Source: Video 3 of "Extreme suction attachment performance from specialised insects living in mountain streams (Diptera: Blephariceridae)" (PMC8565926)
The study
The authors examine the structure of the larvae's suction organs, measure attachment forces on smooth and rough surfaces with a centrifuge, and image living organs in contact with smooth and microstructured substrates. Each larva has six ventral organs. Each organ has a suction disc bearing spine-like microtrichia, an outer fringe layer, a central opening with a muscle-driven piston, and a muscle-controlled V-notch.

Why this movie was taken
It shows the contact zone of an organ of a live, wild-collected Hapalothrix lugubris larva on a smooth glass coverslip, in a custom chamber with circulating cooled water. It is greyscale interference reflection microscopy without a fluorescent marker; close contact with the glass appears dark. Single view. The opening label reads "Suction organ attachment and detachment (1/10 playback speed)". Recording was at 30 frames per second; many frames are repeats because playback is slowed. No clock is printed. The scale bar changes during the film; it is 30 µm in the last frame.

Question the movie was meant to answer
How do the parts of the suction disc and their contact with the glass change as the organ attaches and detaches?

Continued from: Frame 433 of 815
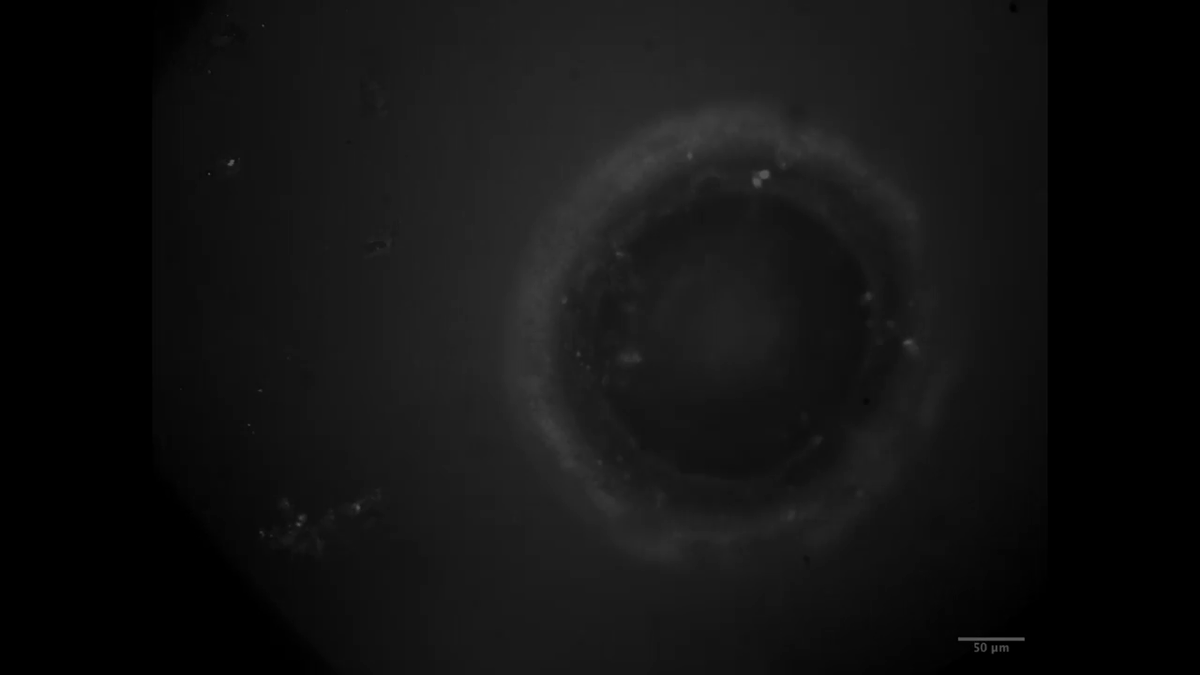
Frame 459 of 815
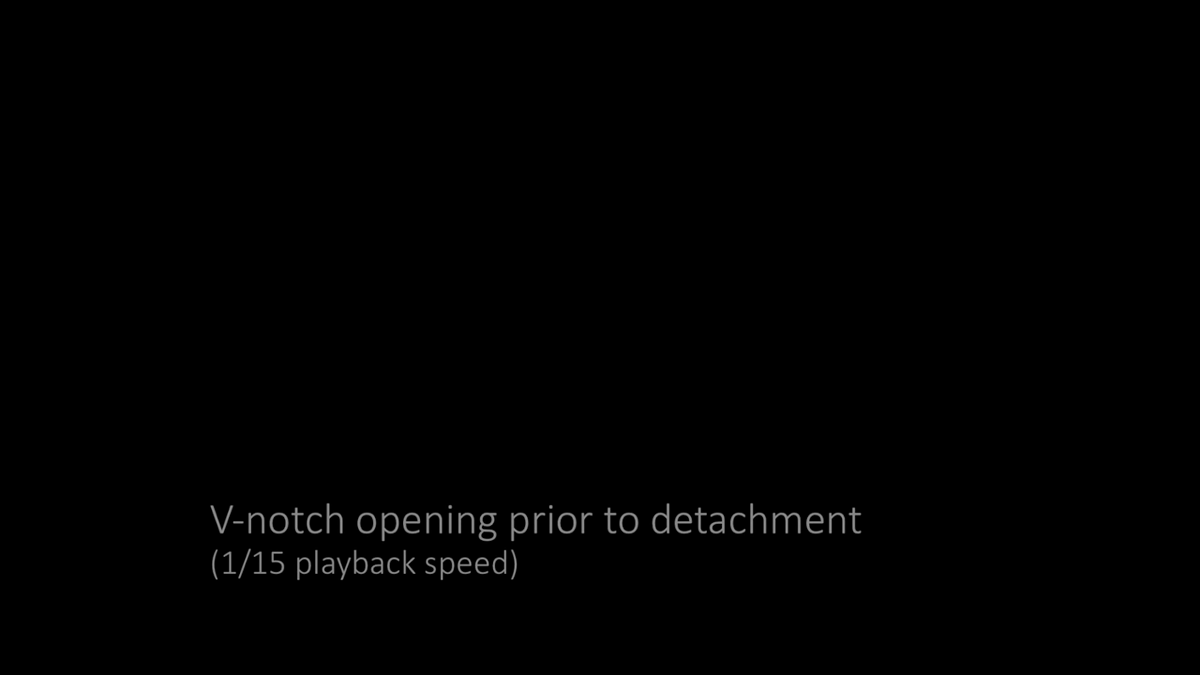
No organ is in view here. The first sequence has ended and a title card introduces a new one, so the larva's next action at its new site was not shown.

The card says the V-notch opens before detachment. That is the authors' reading. The release seen around frame 217 fits it in place, because the lift began at the notch, but not in time: the disc was already sliding in the first recorded image that showed the lift. Muscles opening the notch would let water into the low-pressure space beneath the disc, so the organ could come free without the larva pulling against full suction. In a related genus, *Blepharicera*, dyed water enters through the equivalent nick as the organ is about to detach (PMC7286893).

The useful test is whether the notch edges part while the remaining rim and fringe are still in contact. If the whole rim lifted at once, passive peeling by body pull would be more likely. Playback is now one-fifteenth speed, so 0.1 s of real time fills about 1.5 s of film.

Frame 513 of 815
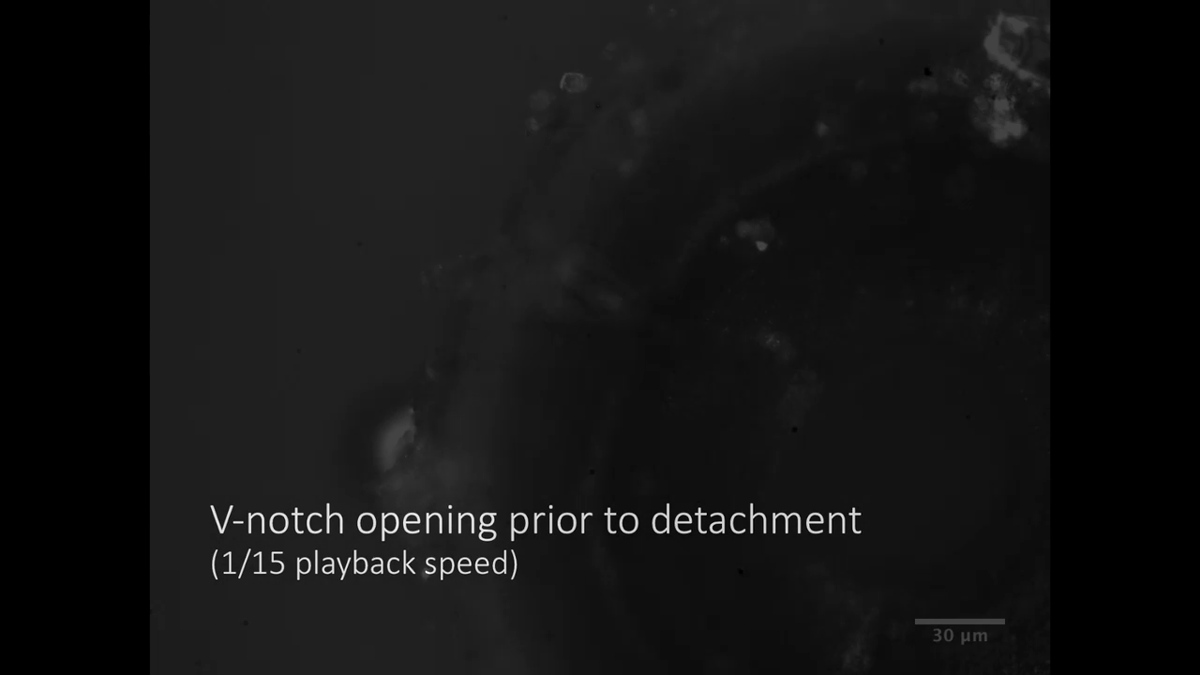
A suction organ is in view again, facing the glass with no visible attachment or release yet. It first emerges from the dark only late in this interval, and the brightening is a fade-in, so it reports no change in cuticle contact. Only part of the organ is shown, at higher magnification. Its faint inner rim curves at a radius of roughly 105–110 µm, matching the earlier ring of about 210 µm, so it is probably the same structure.

The rim is interrupted on the flank facing open glass, where a hazy streak runs inward from the fringe. This is the likeliest V-notch, probably still closed or only narrowly parted, since no wide cleft separates its sides. The dark disc interior fits an attached organ, but the fade hides whether the microtrichia touch.

If muscles open the notch, this streak should widen while the neighbouring rim stays put.

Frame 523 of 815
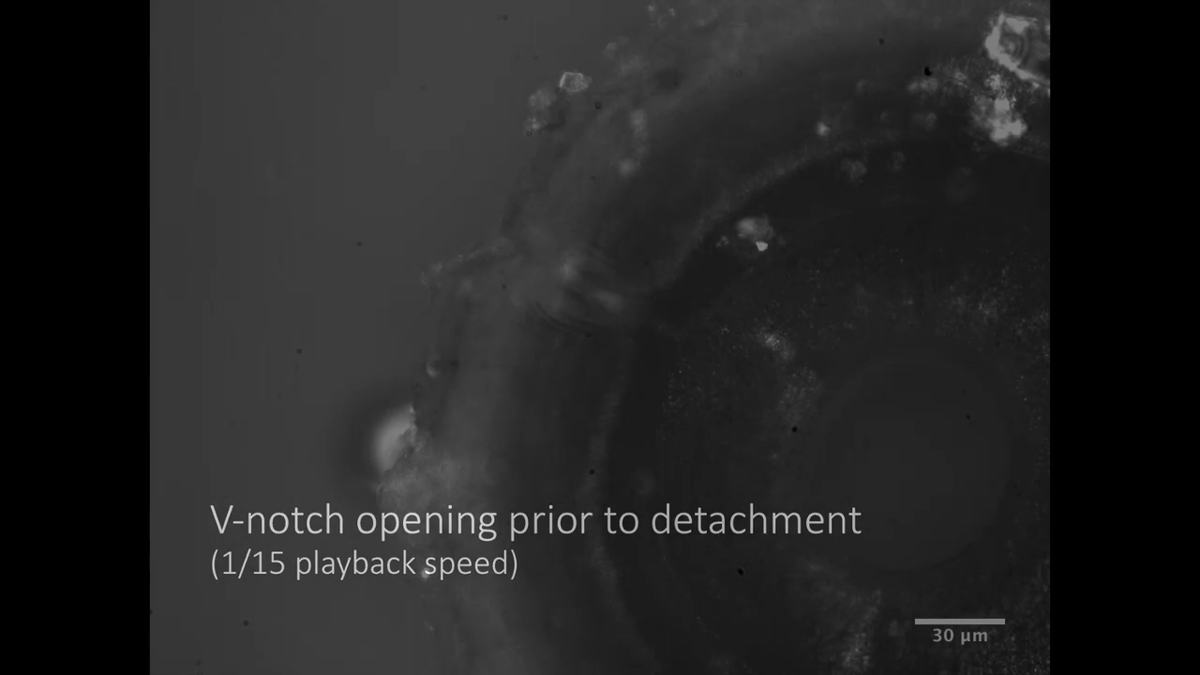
The organ holds its position with the V-notch still closed, probably attached and in the state just before release. The fringe, inner rim and notch keep their places to within a fraction of a micrometre. The brightening is the fade-in, and only about 0.02 s of real time passes, enough for a single new camera image, so this is a snapshot more than a demonstrated hold.

The clearer view shows the rim on one side of the notch curving outward into a narrow set of streaks that crosses toward the fringe, with no wide gap between the two sides. The notch is therefore probably two flaps of the disc margin pressed together, which would keep water out of the low-pressure space. The thin rim and the broad dark zone outside it resemble the disc after reattachment at frame 319, supporting a seal here.

The central opening now appears as a smooth circle about 73 µm across, wider than the 65 µm seen in the first sequence, so this may be a different organ or a different larva. Fine specks around it are probably microtrichia, but their bright signal does not show tip contact. The piston's height cannot be read.

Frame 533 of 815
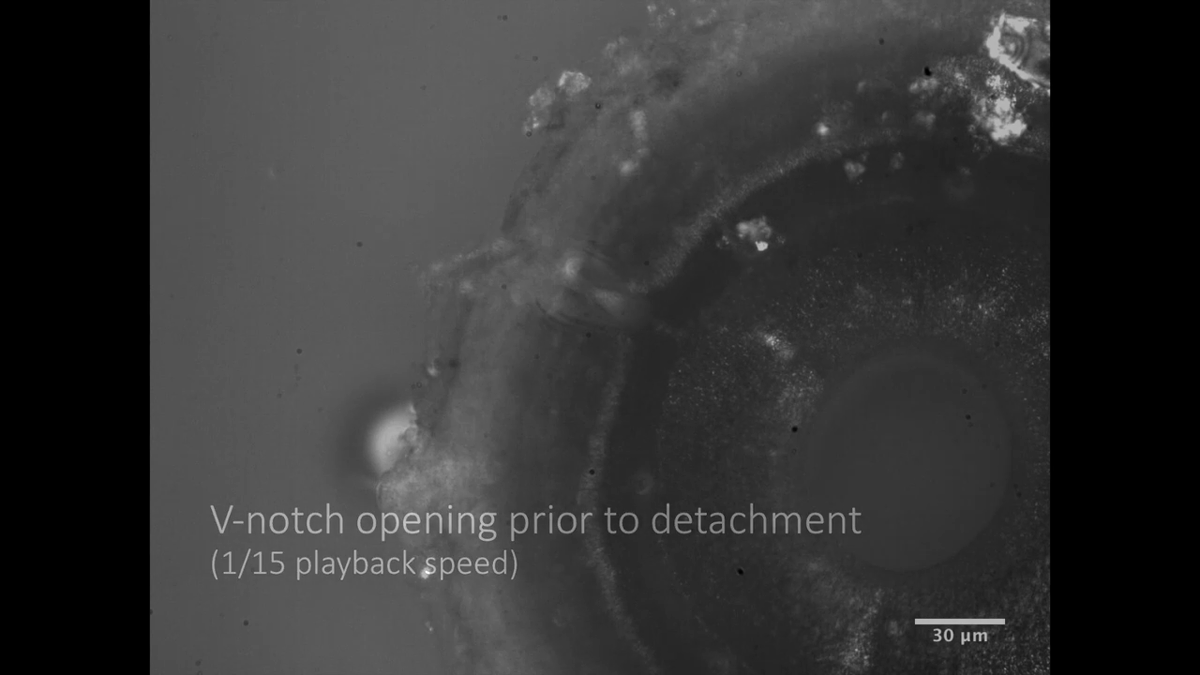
The organ still holds on with the V-notch closed, and no release has begun. The rim ends beside the notch, the fringe and the central opening (about 73 µm across) keep their places to within about 0.1 µm. The interval covers only about 0.02 s of real time, with one new camera image, and the brightening is the fade-in.

The clearer view shows the notch as narrow, lens-shaped folds between the fringe and the inner rim, which supports two pressed flaps acting as a closed valve. The darkest band now lies just inside the rim and reaches the notch's inner end. It may be disc margin held close to the glass, though recessed cuticle would also look dark, so my emphasis at frame 523 on the zone outside the rim was incomplete.

The rim now looks grainy, perhaps from fine microtrichia, but it is still only about 6–8 µm wide, so this is not the early-release broadening seen at frame 169.

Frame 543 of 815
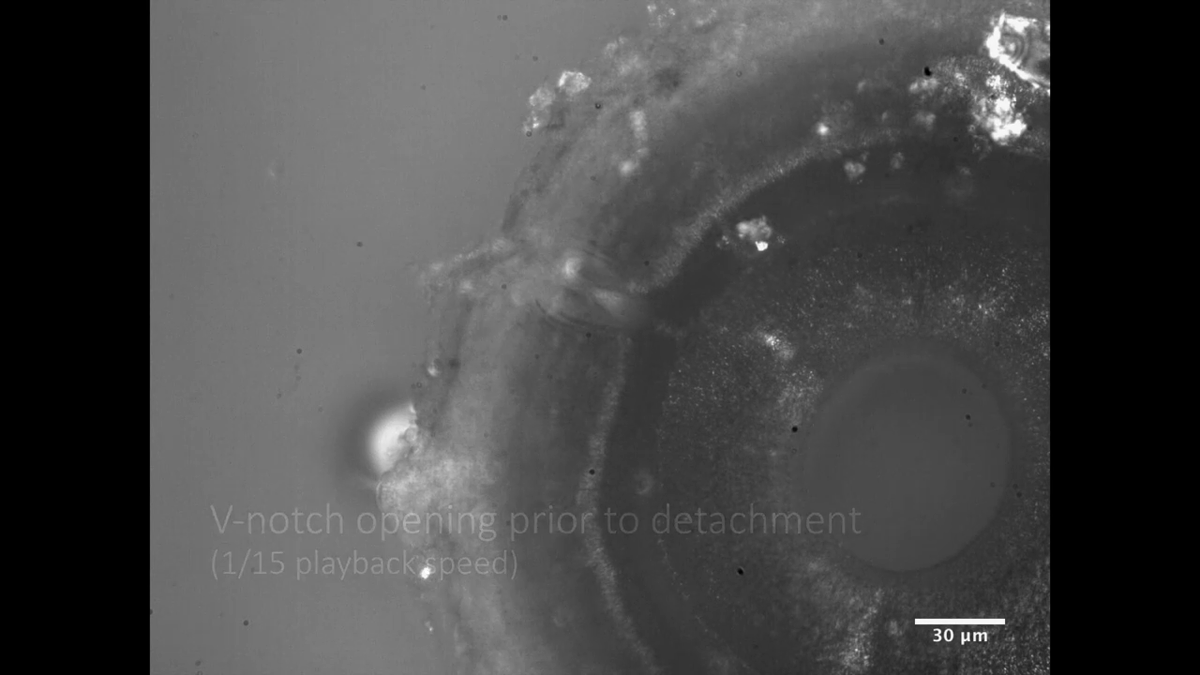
The organ's state is unchanged because these frames repeat one recorded image: the V-notch is closed and release has not begun. The identical positions of the folds, rim ends, fringe and opening are a baseline for judging the notch's opening and no evidence of a stable hold. Only the fade-in alters the brightness.

With the fade nearly over, the band just inside the rim remains darker than both the fringe and the water-backed glass, which fits disc margin held close to the coverslip, though recessed cuticle is still possible. The central opening is evenly grey and featureless, probably because it leads into the water-filled chamber beneath the piston, where nothing touches the glass. The fine bright specks between this band and the opening are probably microtrichia, but I still cannot tell whether their tips touch. The piston's position remains unreadable.

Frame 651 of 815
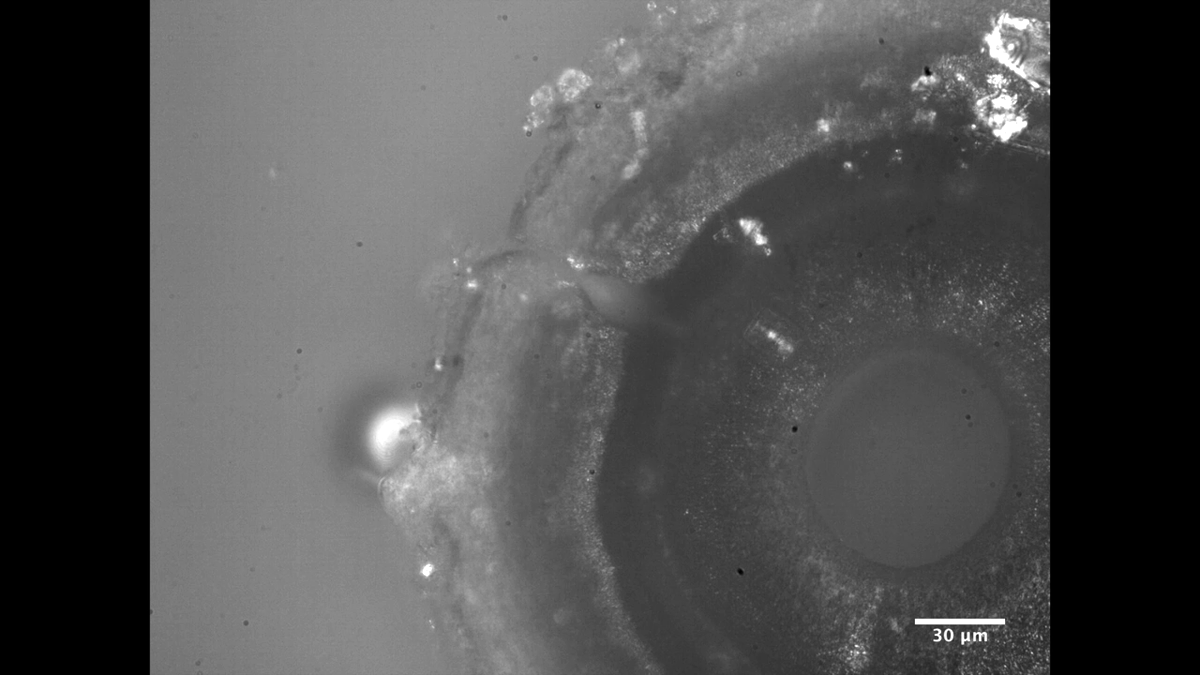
The organ appears to be starting to release: the V-notch begins to part at its inner end while the fringe stays anchored. Over about 0.24 s of real time, the notch's pressed folds first give way to a small smooth wedge. Late in the interval this wedge widens from roughly 8 to 14 µm at mid-length, its tip extends outward, and the neighbouring fringe is drawn into a curved edge. No clear channel yet crosses the whole margin, so water entry is not shown. The central opening and the specks around it creep 1–2 µm while most of the fringe moves less than half a micrometre. This favours a local pull at the notch over the body dragging the whole disc off, although a slight shear of the inner disc has begun.

The grainy inner rim broadens gradually, mostly outward, from about 8 to nearly 20 µm on one side of the notch. This supports broadening as an early-release sign, perhaps because the margin tilts and exposes more fine microtrichia to view. The dark band inside the rim also spreads inward as specks there fade. If cuticle is lifting, that darkness is not tight contact, so my contact reading at frames 533 and 543 is weaker, although a small focus change may contribute.

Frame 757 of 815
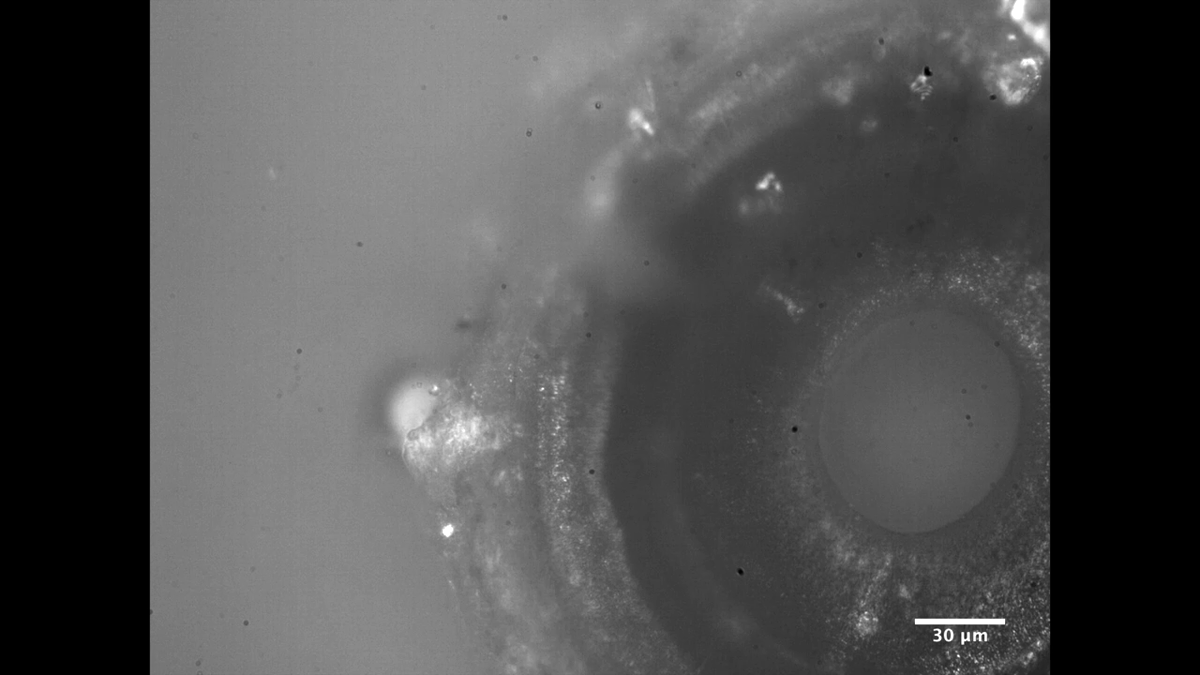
The V-notch opens right across the disc margin before the organ moves off, the order expected if muscles open a valve to release suction. The opening is sudden: in the first recorded step of this interval, about 0.03 s, the wedge becomes a blurred gap and the rim ends swing apart to roughly 30 µm, while the central opening moves less than 1 µm. Over the next 0.1 s the opening drifts only another micrometre or so. Water probably enters here and equalises the pressure, though flow itself is not visible.

Only late in this 0.24 s interval does the organ shift faster, accelerating to nearly 4 µm per recorded step, about 13 µm in total past fixed specks. The fringe beside the notch and along one flank blurs, as if peeling off the glass, while the opposite flank stays better resolved. This notch-first order argues against body pull lifting the whole rim at once, although pull probably drives the final slide.

The central opening's edge sharpens during this release, whereas it softened during the first one at frame 217. Its sharpness therefore does not reliably report the height of the disc centre, and tilt or focus could explain either. The opening keeps its width, and no piston stroke is evident.

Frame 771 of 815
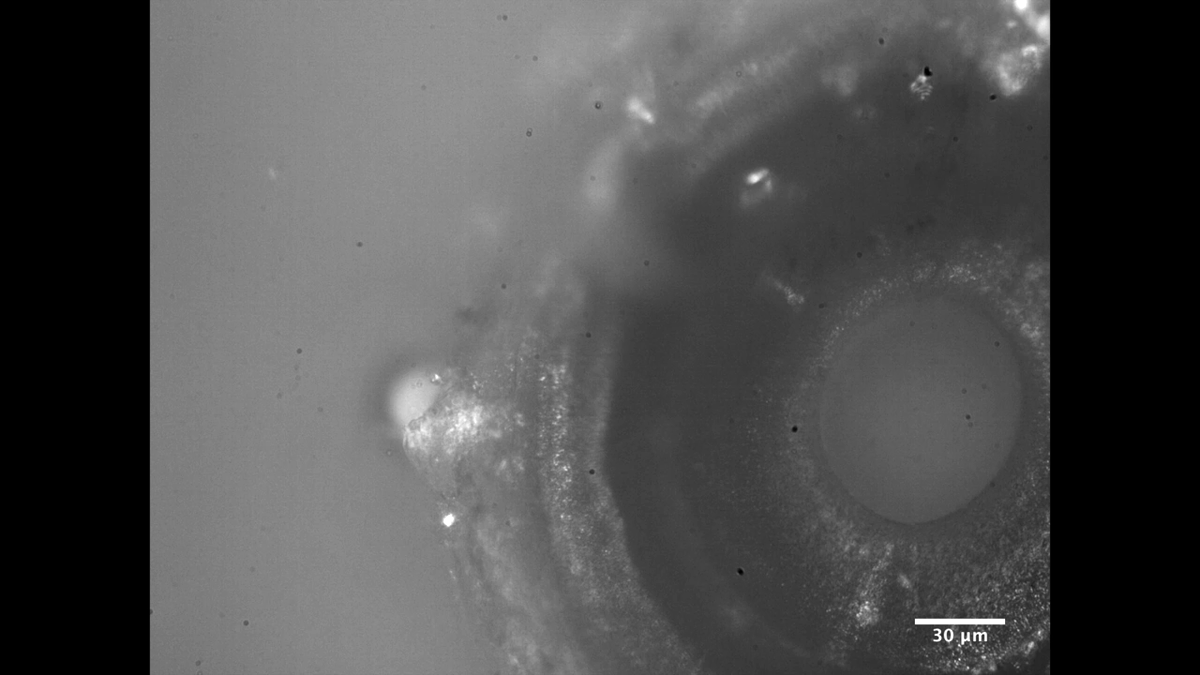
The organ keeps sliding with its V-notch held open, so the larva is now moving a disc it has already unsealed. The fringe, rim and central opening together travel about 3 µm past a particle stuck to the glass, in roughly 0.03 s of real time. Body or leg-like lobe movement probably drives this slide, since the parts move almost as a unit. The gap between the rim ends hardly changes, suggesting that the notch has finished its main opening. Fine texture on the flank beyond the notch blurs further, consistent with more peeling there, though tilt could contribute.

A bright particle under the disc changes shape and shifts about 4 µm relative to the disc, roughly toward the notch. It is probably loose in a water film, which supports a gap beneath the disc, but its direction gives no evidence of inflow through the notch. The central opening keeps its size and edge, with no visible piston stroke.

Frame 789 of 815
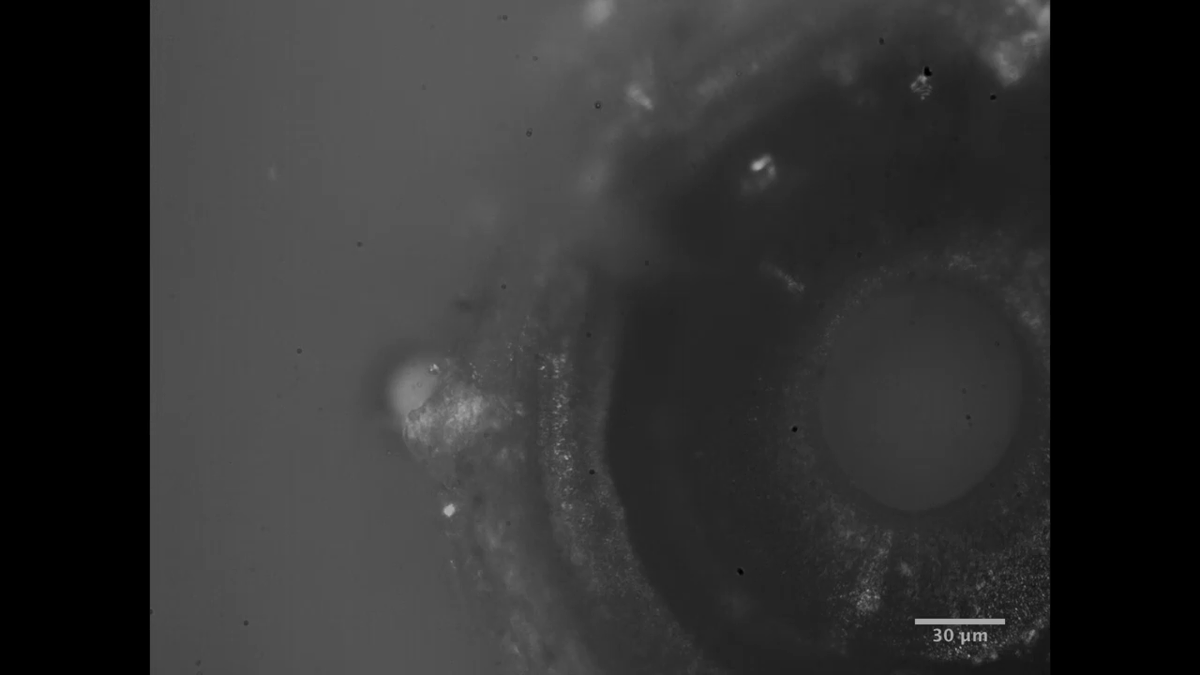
The larva is still sliding the released organ across the glass with its V-notch open. The fringe, rim and central opening travel together about 3–4 µm past a stuck particle in roughly 0.04 s of real time. This is close to the earlier slide speed, so movement of the body or its lobe probably still carries the organ. The gap at the notch remains hazy and similarly wide, with no sign of the rim ends closing or the disc resealing. The opening keeps its size, and the piston shows no stroke.

The darker disc and dimmer microtrichia cannot be read as new contact, because the scale bar fades too. Specks on the notch side of the opening lose more detail than those opposite, perhaps because that side is lifting, but the fade may contribute.

The bright particle under the disc now moves nearly with it, so my frame 771 case for a loose particle in a water film is weaker.

